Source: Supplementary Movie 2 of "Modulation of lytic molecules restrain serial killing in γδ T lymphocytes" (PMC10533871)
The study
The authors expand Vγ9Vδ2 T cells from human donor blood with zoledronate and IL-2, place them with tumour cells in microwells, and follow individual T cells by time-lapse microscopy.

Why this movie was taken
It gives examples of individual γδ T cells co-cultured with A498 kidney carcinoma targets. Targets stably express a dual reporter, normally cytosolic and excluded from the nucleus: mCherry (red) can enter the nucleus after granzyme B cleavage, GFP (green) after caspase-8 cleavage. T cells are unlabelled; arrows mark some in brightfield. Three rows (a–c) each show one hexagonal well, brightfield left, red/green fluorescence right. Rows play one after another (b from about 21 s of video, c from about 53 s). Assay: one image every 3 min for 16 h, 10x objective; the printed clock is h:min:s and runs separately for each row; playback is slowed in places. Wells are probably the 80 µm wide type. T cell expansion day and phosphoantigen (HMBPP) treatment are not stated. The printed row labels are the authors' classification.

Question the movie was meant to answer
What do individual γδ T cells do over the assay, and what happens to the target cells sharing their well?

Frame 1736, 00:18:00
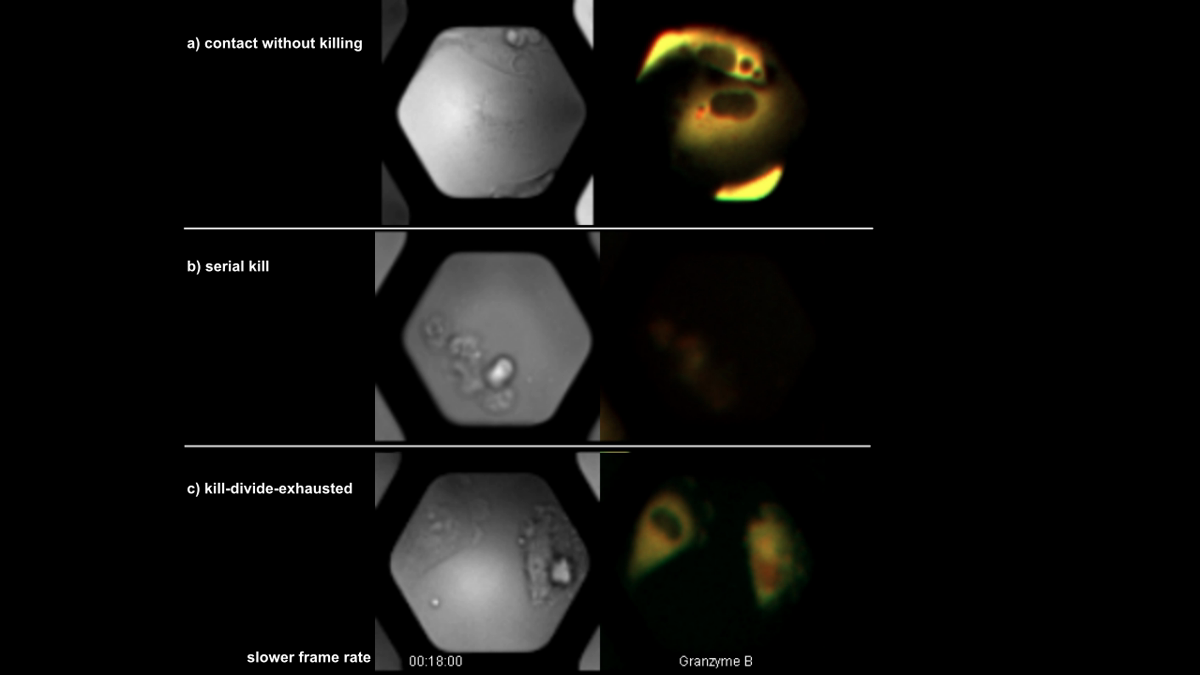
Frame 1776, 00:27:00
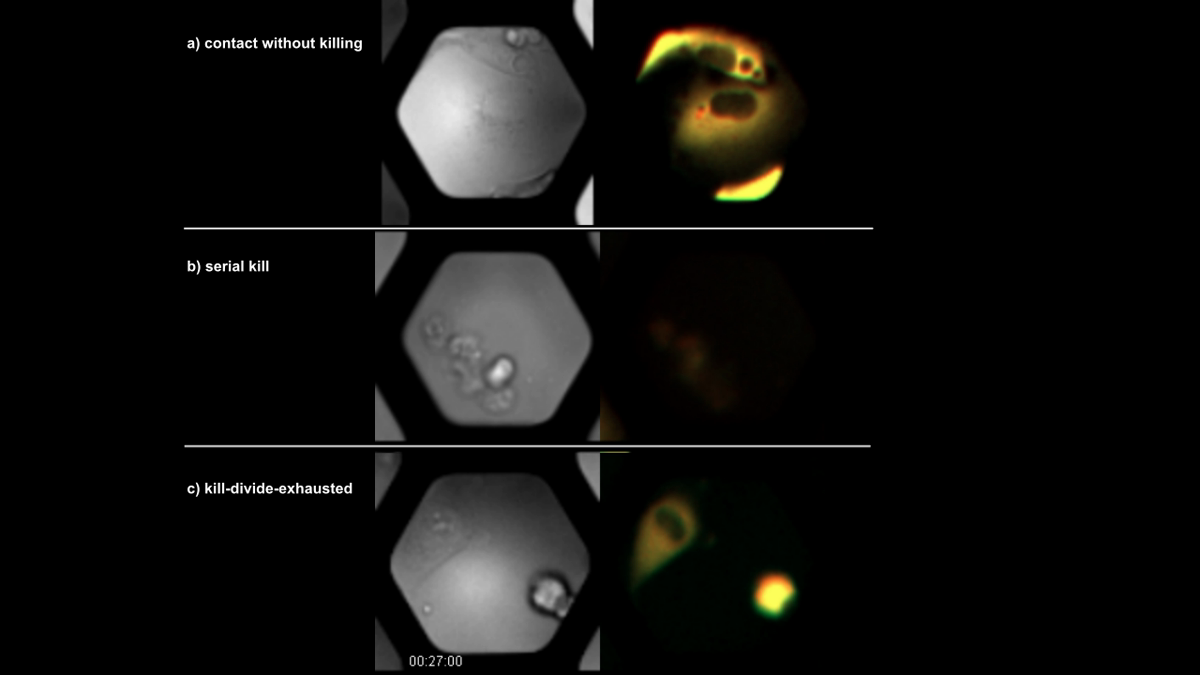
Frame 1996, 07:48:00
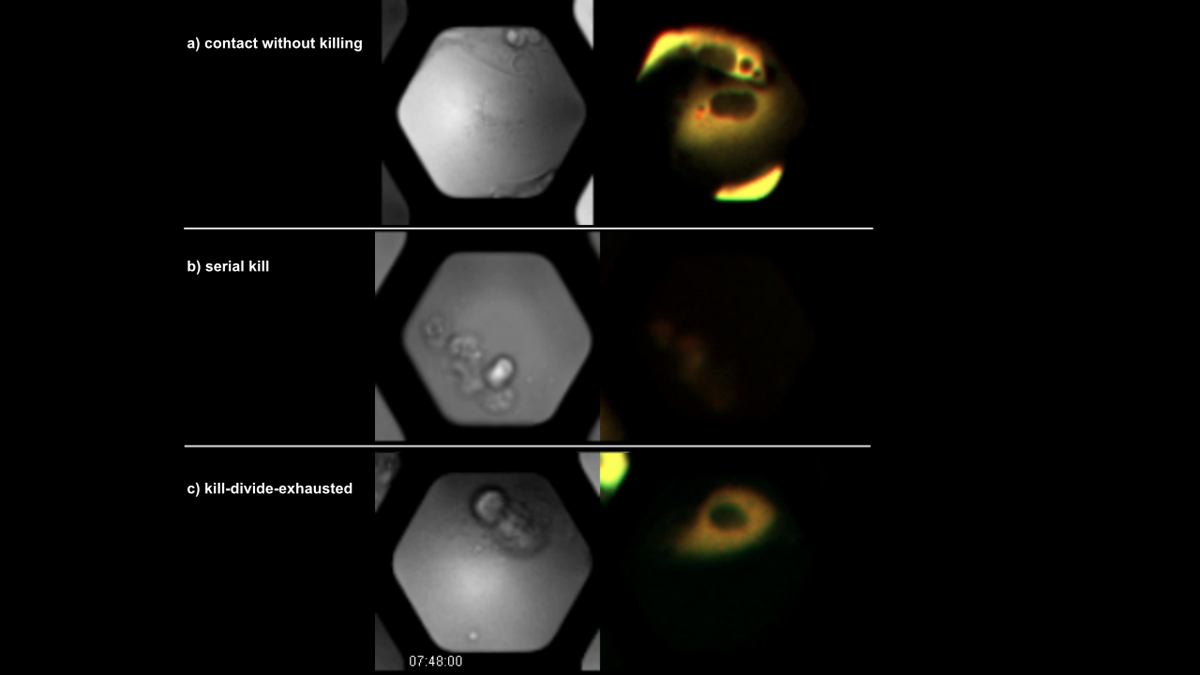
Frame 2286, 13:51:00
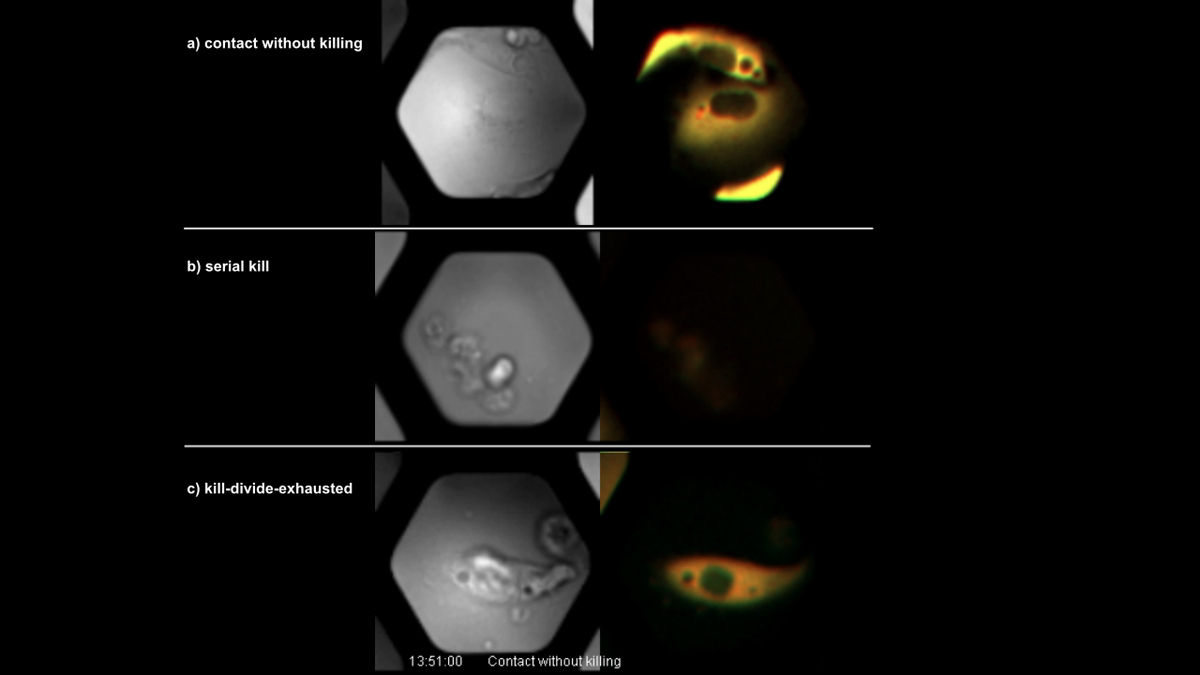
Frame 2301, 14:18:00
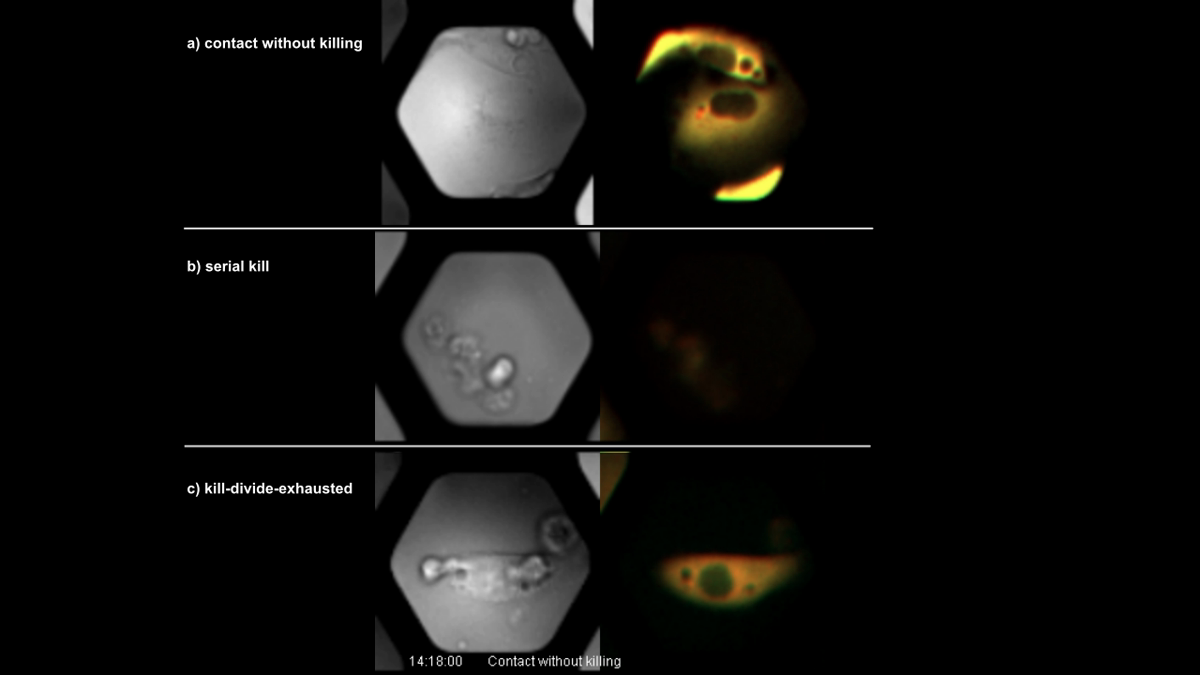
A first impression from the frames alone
The T cell stays rounded for about 3.5 h before dividing, and much of the 'contact without killing' falls in this phase. In the frames, the T cell in c is a compact sphere in every view at 7:00, 7:48, 9:09 and 10:24, then splits by about 10:27. The dividing T cells in wells a and b showed rounding for only about 25-50 min before division in the views available. Through this phase the cell touches a living target whose nucleus stays dark. In b, the long gap between kills 3 and 4 also contains a sphere phase (about 4:18-5:06), and killing resumes once the daughters have moved. Established knowledge: T cells polarise the centrosome and granules toward the target, and mitotic cells use the centrosome for the spindle. Inference: part of the apparent exhaustion may be a cell-cycle pause in cytotoxicity, with an unusually long G2/mitotic delay or a disengaged rounded state in c. This does not explain the further hours without killing after division.

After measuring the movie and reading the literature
T cell sits round for hours before dividing
After one kill, one human γδ T cell sat nearly still as a ball between a dead and a living tumour cell for almost four hours before dividing, but only about its last 15 to 30 minutes look like ordinary division, and nothing here shows that the ball state is what stopped it killing.

What could not be tested comes first. The claim that division pauses killing needs kill rates aligned to division in many cells and a cell-cycle or centrosome label. These movies offer one usable dividing killer, unlabelled, so cause is untested.

What is seen is real, in one cell. In well c a γδ T cell kills one tumour cell, stays beside the corpse and reaches the only surviving target with it by about 5:00. It changes shape for about an hour and a half. From 6:36 to 10:24 it is a compact ball in every frame available, and at 10:27 it has split. The printed clock advances, so this is not held video, though frames are 6 to 9 minutes apart.

The ball is probably not all mitosis. Its area rises by 18-20% at about 9:57, half an hour before cleavage, under three tracing settings; it looks smoothly round only from 10:12, but that shape difference disappears under strong smoothing. A late stage of 15-30 minutes fits well a (about 30 minutes; a check, although that cell did not swell) and three divisions in Movie 6 (30-40 minutes by eye). The preceding 3.3 hours are better read as a stationary cell wedged between corpse and living target. This is inference, and focus height could affect both size and shape.

Evidence on killing is mixed. The ball touches the live target in 32 of 32 frames in projection, and the target's nucleus stays dark while the same measurement detects the first victim's red entry. But that target also survives the motile cell beforehand and both daughters for nearly four hours afterwards; rounding covers about 41% of contact. In Movie 3b one other T cell is round in 30 of 30 frames over 1 h 45 min, judged by eye because tracing failed, does not divide in the clip, and its target collapses. That is one cell and a slow collapse without nuclear signal, so it weakens rather than refutes the pause idea. The case claimed in well b is unreadable.

The paper reports long attachments, contacts outlasting death, and non-lethal contacts after the last kill, and added perforin raises kills per killer. None of the figures viewed plots T cell shape or division against kills. The nearest other paper opened shows unpolarised granules around division in CD8 T cells. What remains new is one long rounded phase before one division; its meaning is open.

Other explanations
1. Cell-cycle pause in cytotoxicity (first reader). For: the rounded phase ends in division and no reporter signal appears in it. Against: target also survives motile contact before and after; long rounding with target death in 1 cell (3b). About 15%; not testable here.
2. Mitosis prolonged to 3.8 h. For: a round cell that cleaves; the early/late shape difference is not robust. Against: late enlargement, changing outline earlier by eye, daughters motile. About 10%.
3. Perforin shortage (paper). Added perforin raised kills per killer, 4 donors (Fig. 5e). Explains non-killing, not rounding; compatible with the best reading.
4. Resistant or unrecognised target. Not excluded; one target.
5. Imaging: the cell raised on the corpse may look rounder and larger out of focus, which could also mimic the size step. About 10% as main cause. Held frames occur only in the slowed part after 10:15; the clock otherwise advances.

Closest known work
PMC10533871 (source; opened): same cell; prolonged attachment and contact without killing are already reported. Left as new: the 3 h 48 min rounded phase before one division.
PMC7867409 (nearest other paper, opened by keyword passages): human CD8 T cells; lytic granules randomly placed before and during division and unevenly inherited. Same theme; differs in cell type, and passages read contain no multi-hour rounding or pre-division killing pause.
PMC8822357 (opened by keyword): Vγ9Vδ2 single-cell cytotoxicity; nothing returned on division versus killing.
PMC4820656, PMC3464457 (not opened; abstract openings only): NK cells in microwell chips.
Six searches returned no paper on a pre-division cytotoxic pause; openly licensed abstracts only.

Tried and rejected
First contours in well c jumped at several time points; refitted, 7:33 still failed; repeated with three settings: size step holds, shape difference does not under strong smoothing. Automatic tracing of the Movie 3b ball failed twice by locking on the well edge (1 of 32 frames hit), so its roundness is by eye only. Well b as a second case: unreadable. Multi-hour pre-division rounding in Movie 6a: not seen. Movie 7 too coarse to time rounding.

